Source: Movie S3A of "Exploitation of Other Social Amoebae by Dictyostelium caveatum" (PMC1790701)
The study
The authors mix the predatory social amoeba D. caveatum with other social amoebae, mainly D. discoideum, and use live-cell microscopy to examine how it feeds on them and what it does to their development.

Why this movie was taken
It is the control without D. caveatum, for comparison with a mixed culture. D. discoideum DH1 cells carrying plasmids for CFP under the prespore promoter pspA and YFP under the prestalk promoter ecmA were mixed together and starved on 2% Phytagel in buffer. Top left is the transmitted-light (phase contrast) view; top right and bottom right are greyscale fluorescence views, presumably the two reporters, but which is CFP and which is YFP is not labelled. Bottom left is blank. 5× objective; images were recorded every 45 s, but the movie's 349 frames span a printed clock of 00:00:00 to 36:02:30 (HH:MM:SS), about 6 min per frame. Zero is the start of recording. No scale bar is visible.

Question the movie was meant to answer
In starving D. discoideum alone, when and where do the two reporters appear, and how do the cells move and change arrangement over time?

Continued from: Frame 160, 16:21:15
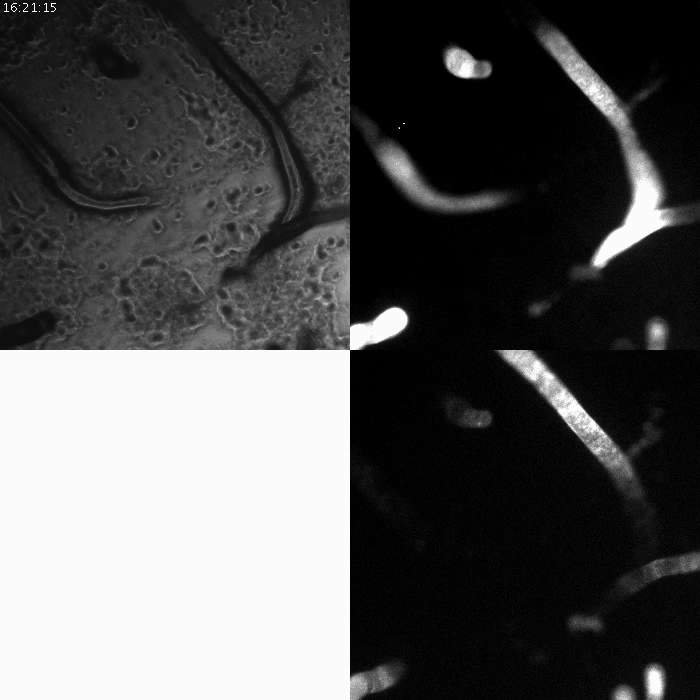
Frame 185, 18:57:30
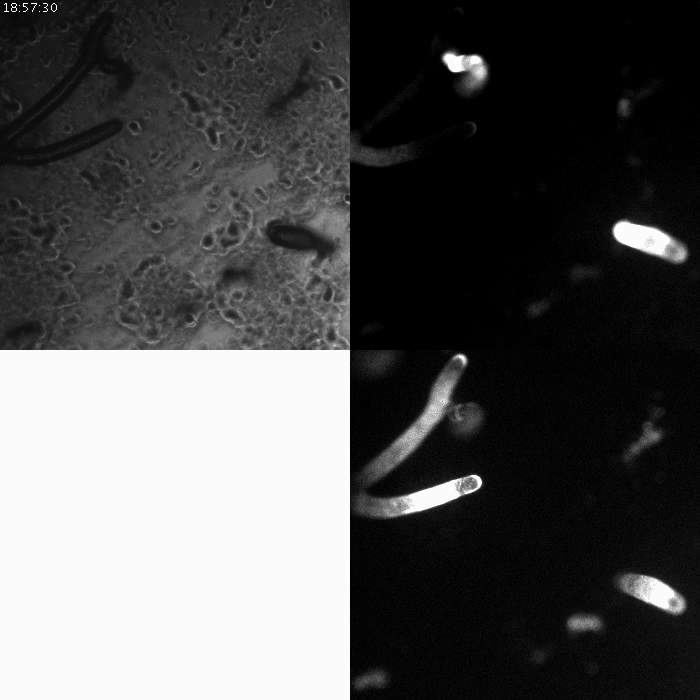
The paired slugs part, as expected if their rears were touching rather than fused: by 16:46 only a weak pspA bridge is left between them, and by 17:11 the leading slug has drawn well away and then leaves the field. One of the ecmA-bright tips from below proves to be a slug that curves past the companion and leaves by about 17:50.

The companion stops travelling: its pspA-bright rear stays put while its ecmA-positive front blurs, shortens and by 18:32 overlaps the rear. It then lies down in a new direction with distinct zones. Rearing and settling is likely, though its front could have broken away and a new tip formed. No stalk or spore head is visible yet, so whether this halt leads to culmination is open.

Two long ecmA-rich arms enter by 18:32 with little pspA signal, presumably with prespore cells behind, out of view. Their bright tip rims may be optical, as the lower arm's pspA view shows one too.

The uppermost mound now makes a swinging, curled finger touching one arm; fusion is unproven. The ecmA-positive patches stay in place, as expected for stranded cells or sheath.

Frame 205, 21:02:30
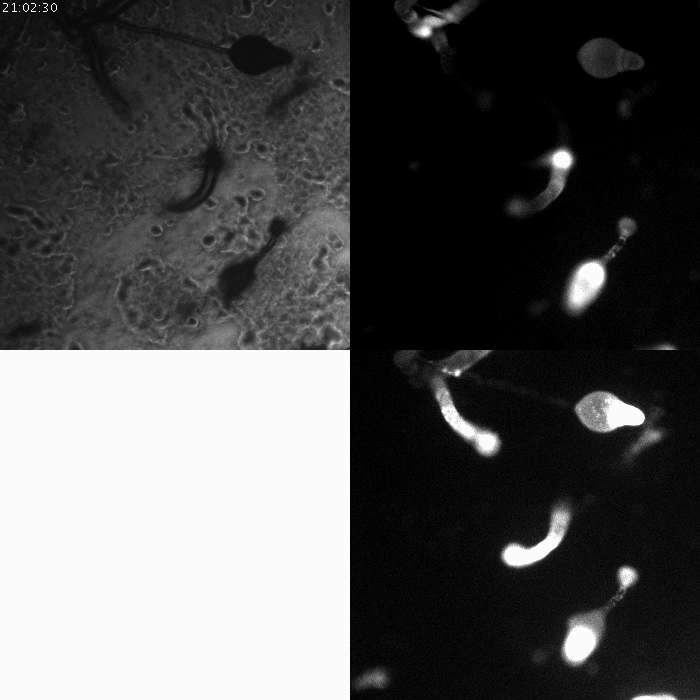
The first fruiting bodies are forming. The companion slug contracts to a compact body by 19:16, re-extends with its ecmA-bright end leading, and creeps over the ecmA-positive patch stranded there; by 20:00 it carries a small knob behind its prespore mass. That mass then draws away, leaving a thin, granular stalk joined to the knob, probably the basal disc. From other work, prestalk cells vacuolate into stalk as prespore cells are lifted, which would explain the grain. The halt was therefore probably the prelude to culmination.

A second fruiting body topples into view. A blurred ecmA-positive disc, as expected for a head raised above focus, sweeps past between 20:25 and 20:37; by 20:56 a sharp flask with an ecmA-bright apex and a long stalk lies on the gel. Its pspA signal is weak, for reasons the movie does not show.

The lower arm proves a fast slug whose pspA-rich rear follows it across, as presumed. A second ecmA-rich slug runs into that rear at about 20:18. By 20:25 the first slug has drawn free, leaving a pspA-bright piece at the second slug's tip. The piece holds its place while the second slug, itself only weakly pspA-positive, slides through and makes it its rear. Captured prespore cells are therefore likely; its later brightening suggests that the second slug's own trailing cells join them. Migration and culmination thus coexist.

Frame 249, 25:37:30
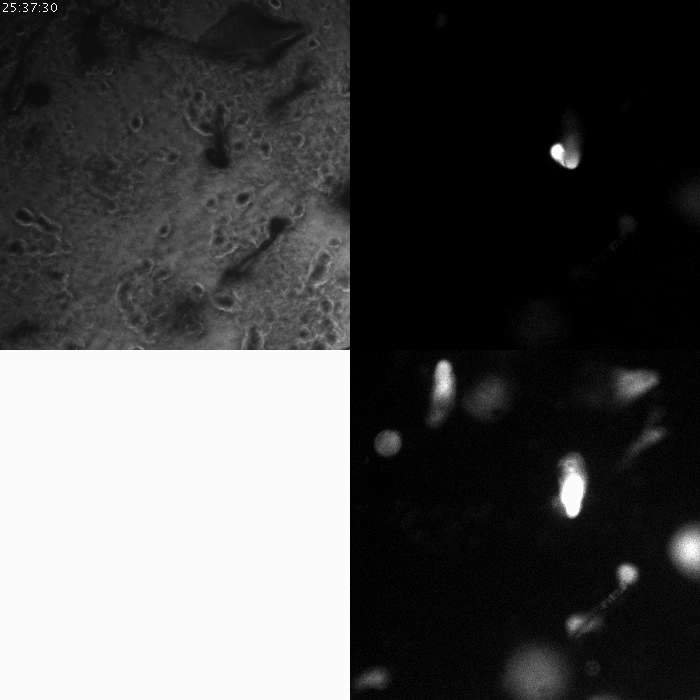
Culmination advances as the companion's prespore mass rises out of focus. By 21:46 it has drawn further from its basal disc along a granular stalk, and by 22:36 it is a blurred disc, probably a developing spore head held above the gel. The ecmA-positive clump beside the stalk lies where the slug's patch was stranded at 16:15, so it is probably that patch uncovered again, not a new part of the fruiting body. From 21:21 to 24:35 the head's pspA signal falls about 14-fold while its ecmA signal only halves. Defocus would weaken both, so the CFP signal itself is lost: prespore expression probably ends as the cells mature, though faster bleaching of CFP is possible.

The toppled second fruiting body collapses. Within one six-minute step, at 21:21, its flask-shaped head flattens into a wedge and its remaining pspA signal almost vanishes, while the apex stays ecmA-bright. Probably the head burst and spread over the gel, so this sudden loss need not mean maturation.

Other blurred ecmA-positive discs appear, probably raised heads. The central slug stalls: its pspA-bright rear stays anchored while its ecmA-rich front swings repeatedly around it. That mass therefore belongs to, or is firmly attached to, this slug. By 25:37 the body is foreshortened, probably rearing; no stalk yet proves culmination.

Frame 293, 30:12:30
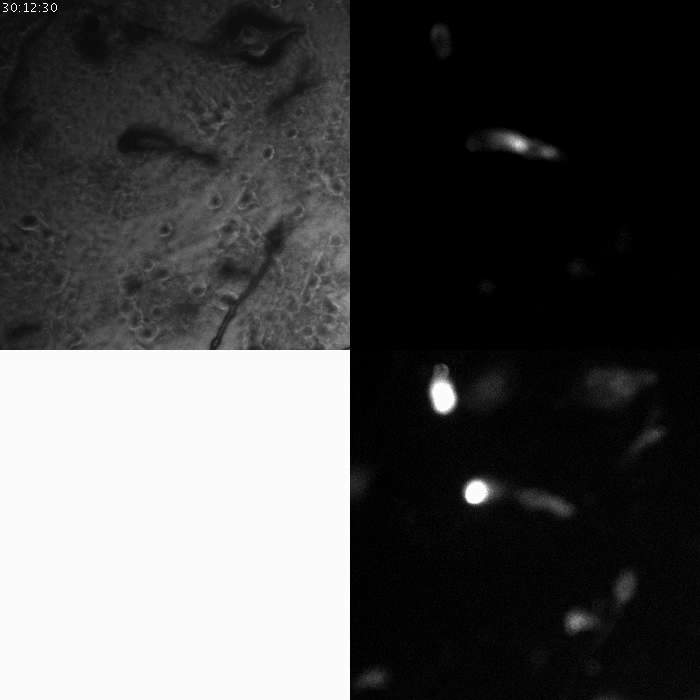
Migration and delayed culmination still run side by side. A long slug enters by about 26:15, its ecmA-rich front leading a pspA-rich rear. It runs along the companion's stalk, reaches the basal disc by about 27:17, and has nearly left by 28:38. As it passes, the blurred spore head slides sideways and leaves the field between 27:30 and 28:01, still rounded. A thin dark strand anchored at the basal disc then swings across the gel and comes to rest by about 28:38, and the disc becomes spindle-shaped. The slug has therefore probably dragged the fruiting body over, and the strand is its stalk, because a slime trail would not swing. The loss of the head from view does not mean spore release.

The central slug keeps changing form: it extends, shortens and curls again, then stretches the opposite way by 29:28. By 30:12 its ecmA signal has condensed into a small front cap, with prespore cells behind and a weak ecmA-positive rear, possibly rearguard cells. Its total pspA signal falls by more than half after 29:35. The cap and narrowing body could be the start of culmination, but no bare stalk is visible yet.

The collapsed second head loses ecmA signal. Within it, from about 28:50, a rounded, ring-like body becomes visible in transmitted light without detectable pspA signal, perhaps surviving cells gathering again.

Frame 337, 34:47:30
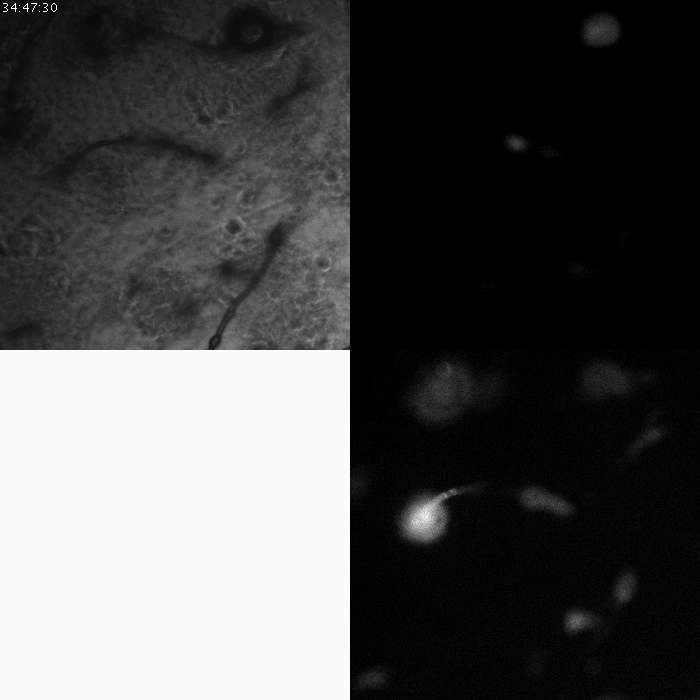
The central slug culminates. Its ecmA-bright front rounds up by 30:56, draws away from the rear after 31:46, and by 32:30 trails a thin, granular ecmA-positive stalk, as expected if prestalk cells are vacuolating in a stalk tube. The slower later blurring of the head probably reflects lifting above the gel. The rear ecmA patch stays put, probably as basal disc or rearguard cells.

The head's pspA signal shrinks to a faint ring by 31:46 and is essentially gone by 32:36, while its ecmA signal holds or rises, so defocus does not explain the loss. Yet a pspA patch left behind near the base, still on the gel, also fades about sevenfold while the ecmA patch beside it hardly changes. The loss is therefore not confined to the raised head: CFP turnover after expression stops, or bleaching, fits as well as spore maturation.

The upper culminant likewise loses pspA, by 30:56; then its ecmA-bright mass blurs and widens above a small, fixed ring, probably its basal disc. The rounded body in the remains of the collapsed second head slowly gains pspA signal from about 31 h, through late expression, arriving cells or autofluorescence; reporter decline is therefore not uniform.

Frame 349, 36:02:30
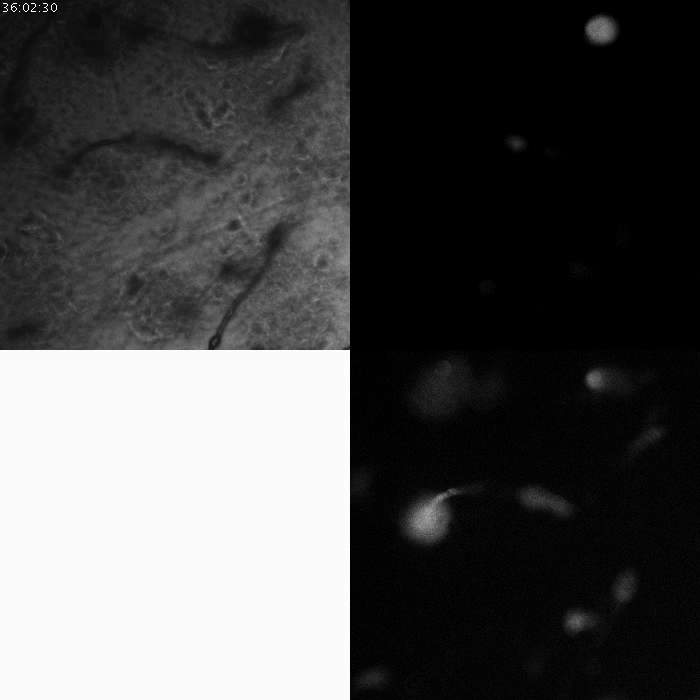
The late rounded body in the remains of the collapsed second head now looks like a living, organising aggregate. Its pspA signal becomes a brighter, smaller, sharper disc, nearly doubling after 35:12. Its diffuse ecmA signal begins to concentrate on one side by 35:25 and forms a compact, bright focus by 36:02, partly overlapping the prespore mass. Prestalk cells are probably sorting into a tip seen nearly end-on, though local ecmA induction or the body moving into focus could contribute. Autofluorescence, a possible source of its pspA rise, is now unlikely. Its position suggests that cells of the fallen head which had not become spores have started development again, although newcomers from outside could have gathered there.

The central culminant holds its position while its ecmA head dims and pspA stays undetectable there, as expected for a settled, maturing fruiting body; bleaching could also cause the dimming. The left-behind pspA patch keeps fading. A small pspA-bright body skirts the lower edge around 35:37–35:50 and then leaves, probably the prespore rear of a passing slug. So even at 36 h, tip formation, migration and completed culmination coexist.

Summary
Starving *D. discoideum* amoebae build a multicellular body by gathering, dividing labour between prestalk and prespore fates, and sorting into a front and a rear. A continuous layer folded into streams by about 1 h 40 and contracted into mounds by 4 h 40, as expected from cAMP relay and chemotaxis, though no waves were visible. The pspA reporter rose from about 6 h 30, diffuse ecmA about an hour later, and a compact ecmA focus marked the first tip from about 8 h 50. A mid-sized mound rotated, slowed and then formed its tip. By 12 h 48 the large mounds were fingers, and from about 13 h 30 they crawled as slugs with ecmA-rich fronts and pspA-rich rears. Bodies joined, stretched, split and took up a small mound. Fruiting bodies formed from about 20 h; one had toppled by 20 h 56 and collapsed by 21 h 21, and another was probably knocked over by a passing slug. pspA signal faded in raised heads. Development stayed asynchronous, with a new aggregate gaining an ecmA focus at 36 h in the remains of the collapsed head.

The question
The movie answers this partly. Timing and tissue pattern are clear: both reporters are dark at 00:00:00, pspA appears in whole mounds from about 6 h 30, and ecmA appears diffusely from about 7 h 25 and is focal at the tip by 09:16:15. Separation is evident by 12:48:45 and clearest at 15:12:30, with prestalk fronts and prespore rears. The rearrangement from layer to mounds, rotating mound, slugs and fruiting bodies is also clear. It cannot show whether cells sort or switch on ecmA locally, because single cells are unresolved. Reporter maturation and defocus limit exact onset times; bleed-through does not explain the diffuse ecmA rise. Bodies leaving the field limit tracking.

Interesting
1. Tips compete for prespore cells. Two fronts share one prespore mass, then split by about 15:31; later, a slug crossing another's tail keeps a pspA-bright piece of it (about 20:25). The events are clear; capture is likely, and the mechanism is a guess. Photoconverting cells at the elbow or crossing, or ablating one tip, would test it.

2. Culminants lose pspA signal while their heads keep ecmA signal (21–25 h and 31–32 h 30). The loss is real, since pspA falls about 14-fold while ecmA halves in one head. Its cause is open: a pspA patch left on the gel fades too, so CFP turnover or bleaching competes with spore maturation. A spore marker and a constitutive CFP control would help.

3. A new aggregate arises within the collapsed head and forms an ecmA focus by 36 h. Cells that had not become spores may restart development, but newcomers are possible. Marking the head's cells by photoconversion would tell. The ecmA-positive patch left by a slug at 16:15 is still there at 36 h, even after a culminant and a slug passed over it; whether it holds live cells is unknown.

